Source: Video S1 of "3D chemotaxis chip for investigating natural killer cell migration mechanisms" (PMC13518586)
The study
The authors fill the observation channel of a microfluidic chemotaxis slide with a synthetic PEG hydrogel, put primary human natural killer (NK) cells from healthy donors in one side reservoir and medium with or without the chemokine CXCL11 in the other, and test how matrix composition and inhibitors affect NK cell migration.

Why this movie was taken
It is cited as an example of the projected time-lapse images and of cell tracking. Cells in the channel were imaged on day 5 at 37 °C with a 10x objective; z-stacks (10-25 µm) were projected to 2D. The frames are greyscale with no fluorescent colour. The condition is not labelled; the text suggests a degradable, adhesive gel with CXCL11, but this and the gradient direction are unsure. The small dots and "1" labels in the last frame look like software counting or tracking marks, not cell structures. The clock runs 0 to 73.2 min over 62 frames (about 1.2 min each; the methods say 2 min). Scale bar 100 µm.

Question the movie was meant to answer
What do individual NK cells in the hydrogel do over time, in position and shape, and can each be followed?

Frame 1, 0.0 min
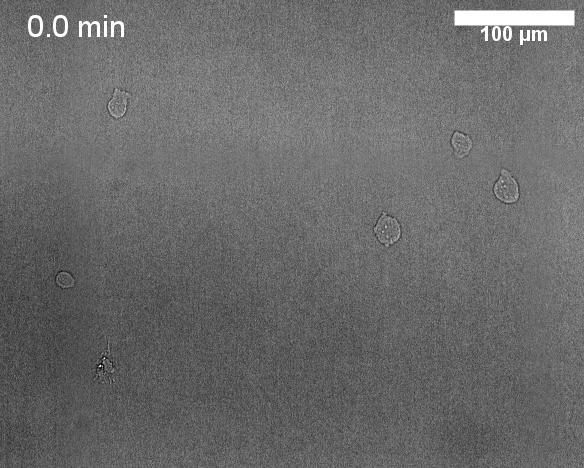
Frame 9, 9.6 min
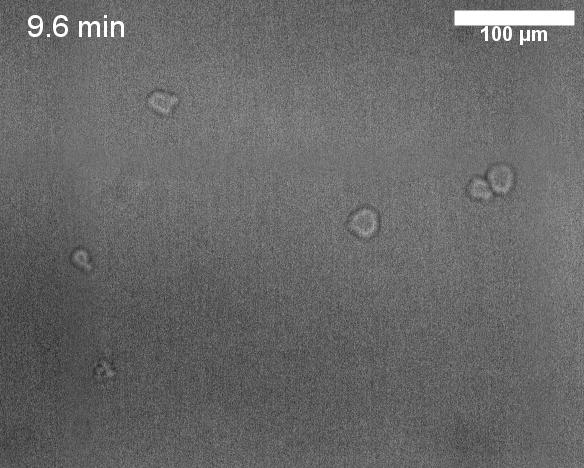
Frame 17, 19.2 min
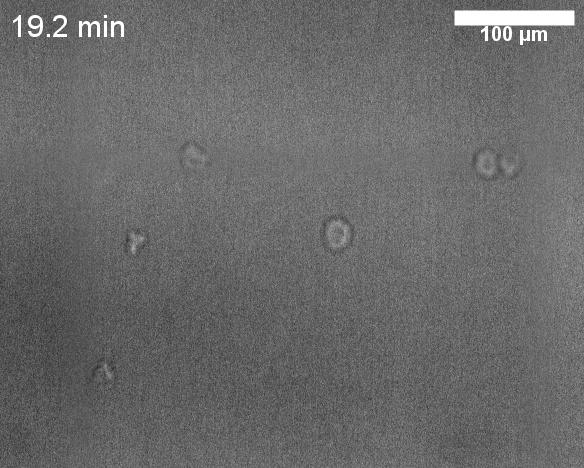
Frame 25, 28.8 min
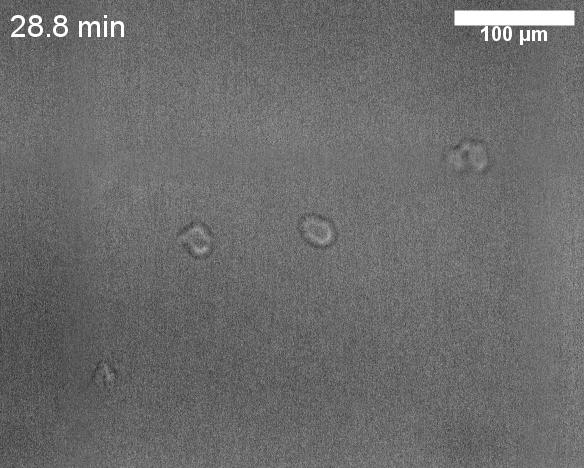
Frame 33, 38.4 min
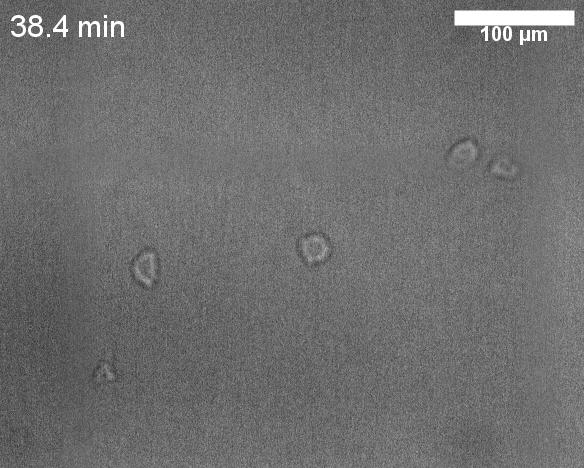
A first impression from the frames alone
The small NK cell circles its partner in one rotational sense for nearly two turns, before, during and after contact. Frames: the small cell lies upper-left of the larger at 0 min, left at 6-7, below at 12, right at 18, above at 22.8-24, left at 28.8, below at 31-32, right at 39-43, upper-right at 45.6-49 and above from about 62 min. If identities are kept by size, this is anticlockwise throughout on this display, roughly 1.8-1.9 turns by eye, with slightly over one turn during contact. The notes describe half-turns and an arc but never join them into one same-sense rotation. Established: leukocyte polarity and the actin cortex can be chiral. Inference: a crawling cell held at its side by adhesion, a curved cavity wall, or an intrinsic turning bias could each keep the sense constant. Against a shared handedness, the left-hand pair passes in the opposite sense at 48-54 min. One pair could also do this by chance.

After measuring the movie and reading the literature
One NK cell circles another nearly two turns
In one filmed pair of human natural killer cells in a synthetic gel, the smaller cell went around the larger in one direction for about 1.3 turns while touching it and about 1.8 turns in all; such cells were already known to crawl laps around target cells, and the cause and any preferred direction remain untested.

The cause of this orbit is untested, and there is one orbit: 1 of 3 close encounters, in 1 recording. Video 2 is the same recording in a wider view, so it is no replicate.

What is seen is firm. The line joining the two right-hand cells turns 657 degrees, 1.82 turns, anticlockwise on the display, with no reversal above 6.4 degrees in the fitted angle. The axis of the combined outline, which ignores identity, follows the same curve with one dip of 16 degrees, and no step exceeds 59 degrees. During contact the rotation is 476 degrees, 1.32 turns; the rest is approach and departure. Which cell is which is less certain. The first reader relied on size, but the size order reverses later. Continuity argues against an exchange, at 32-60 um against 2-19 um per step, yet overlap in depth cannot be excluded.

The small cell does most of the moving, 134 of 160 um, at the same speed before, during and after contact. I infer a persistent crawler sliding round a slower neighbour, its sense set by the meeting. The test of this is weaker than I first wrote. With speeds taken from before contact, a random walk round the partner reaches this rotation in about 2-4% of runs at 4 min persistence and 14-19% at 15 min. The first version, 12-31%, used the speed of the event itself. Cells outside contact range from about 4 to over 25 min. Persistence is therefore possible, not proven.

A shared handedness is not supported: the left-hand pair turns clockwise, the third pair passes anticlockwise without a lap, and six usable non-contact tracks split four to two. A loop fixed in the gel stays open. The loop centre moved 6 um while the partner moved 23 um, and turning went on after separation, but a rotated-loop control was negative (p = 0.47) and no cavity is visible.

In the passages I read, the source paper analyses cells singly and does not mention pairs or circling; the supplement text and Figures S1 and S12 do not show it either. Figure 2 could not be opened. The kind of behaviour is known: an IL-2-activated NK cell was filmed making several laps around a target before detaching. What is left as new is one measured orbit around another NK cell in a 3D synthetic gel.

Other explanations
1. A loop or cavity fixed in the gel (about 0.25). For: second-loop centre is 6 um from the first while the partner's mean position moves 23 um; second-loop points lie 6.1 um from the first loop in lab coordinates, 9.8 um in partner coordinates; turning continues after separation at 27-41 um. Against: a randomly rotated second loop fits equally well (6.0 um, p = 0.47), and no cavity edge is visible.
2. Intrinsic handed bias of NK cells (about 0.08). For: one sustained sense; among 6 usable non-contact tracks 4 turn anticlockwise and 2 clockwise, and one (C2) turns +263 degrees alone. Against: that split is what chance gives; the left-hand pair is clockwise. A seventh track (small-left) failed: it stayed in place while a check followed that cell for 82 um.
3. Mutual doublet rotation as in confined epithelial pairs (about 0.07). Against: motion is unequal and the partner drifts 36 um in contact.
4. Projection or identity error (about 0.05). Axis rotation is identity-free and continuous, but one cell passing above or below the other in z cannot be excluded.
5. Mirrored image: not testable, since both videos come from one recording.

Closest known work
Nearest: PMC3945532 (opened, passages). IL-2-activated human NK cells show motile scanning; Figure 5A's legend says an NK cell 'moves several laps around the target cell before detaching'; the criteria were met by 25% of activated and 8% of resting conjugates. Same: laps round a touched cell, then departure. Different: the partner is a 293T target in a microwell. Left as new: one NK-NK orbit in a 3D PEG gel, with its turning sense measured frame by frame.
PMC10259515 (opened, passages): zebrafish hair-cell pairs rotate up to 180 degrees about equally both ways; it reviews persistent in vitro pair rotation under confinement, adhesion and persistence. Differs in cell type and confinement.
PMC5225448 (opened, passages): NK-NK contacts in microwells, with granules polarised to neighbours often for over 30 min and no killing seen; shows such contacts last this long, but no orbit in the passages read.
PMC5736583 (opened, passages): Dictyostelium clockwise bias of 0.8 degrees/min, a population effect about 20 times slower.
PMC6650390 (opened, passages): NK cells in collagen and target contacts; no NK-NK orbit in passages read.

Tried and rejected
Identity by size: rejected, size order reverses. Identity swap: unlikely by linking cost. Video 2 as replicate: rejected, same field. Shared handedness: not supported, mixed senses. Repeated dimming on the right as a sign of a tilted path: no consistent contrast dip. Path re-use: control p = 0.47. Earlier chance test: corrected downwards with independent speeds. Earlier statement that a lone track stays aligned about 10 min: corrected; that track (number 12) includes its contact phase, and its pre-contact part gives 0.32 at 9.6 min. A check tracks include debris and background and are not used as statistics. Fixed-direction simulation: uninformative by construction. Tests not possible here: many pairs, 3D positions, LFA-1 or actin block, mirror check. Several literature searches returned little; a last one on motile scanning was refused.

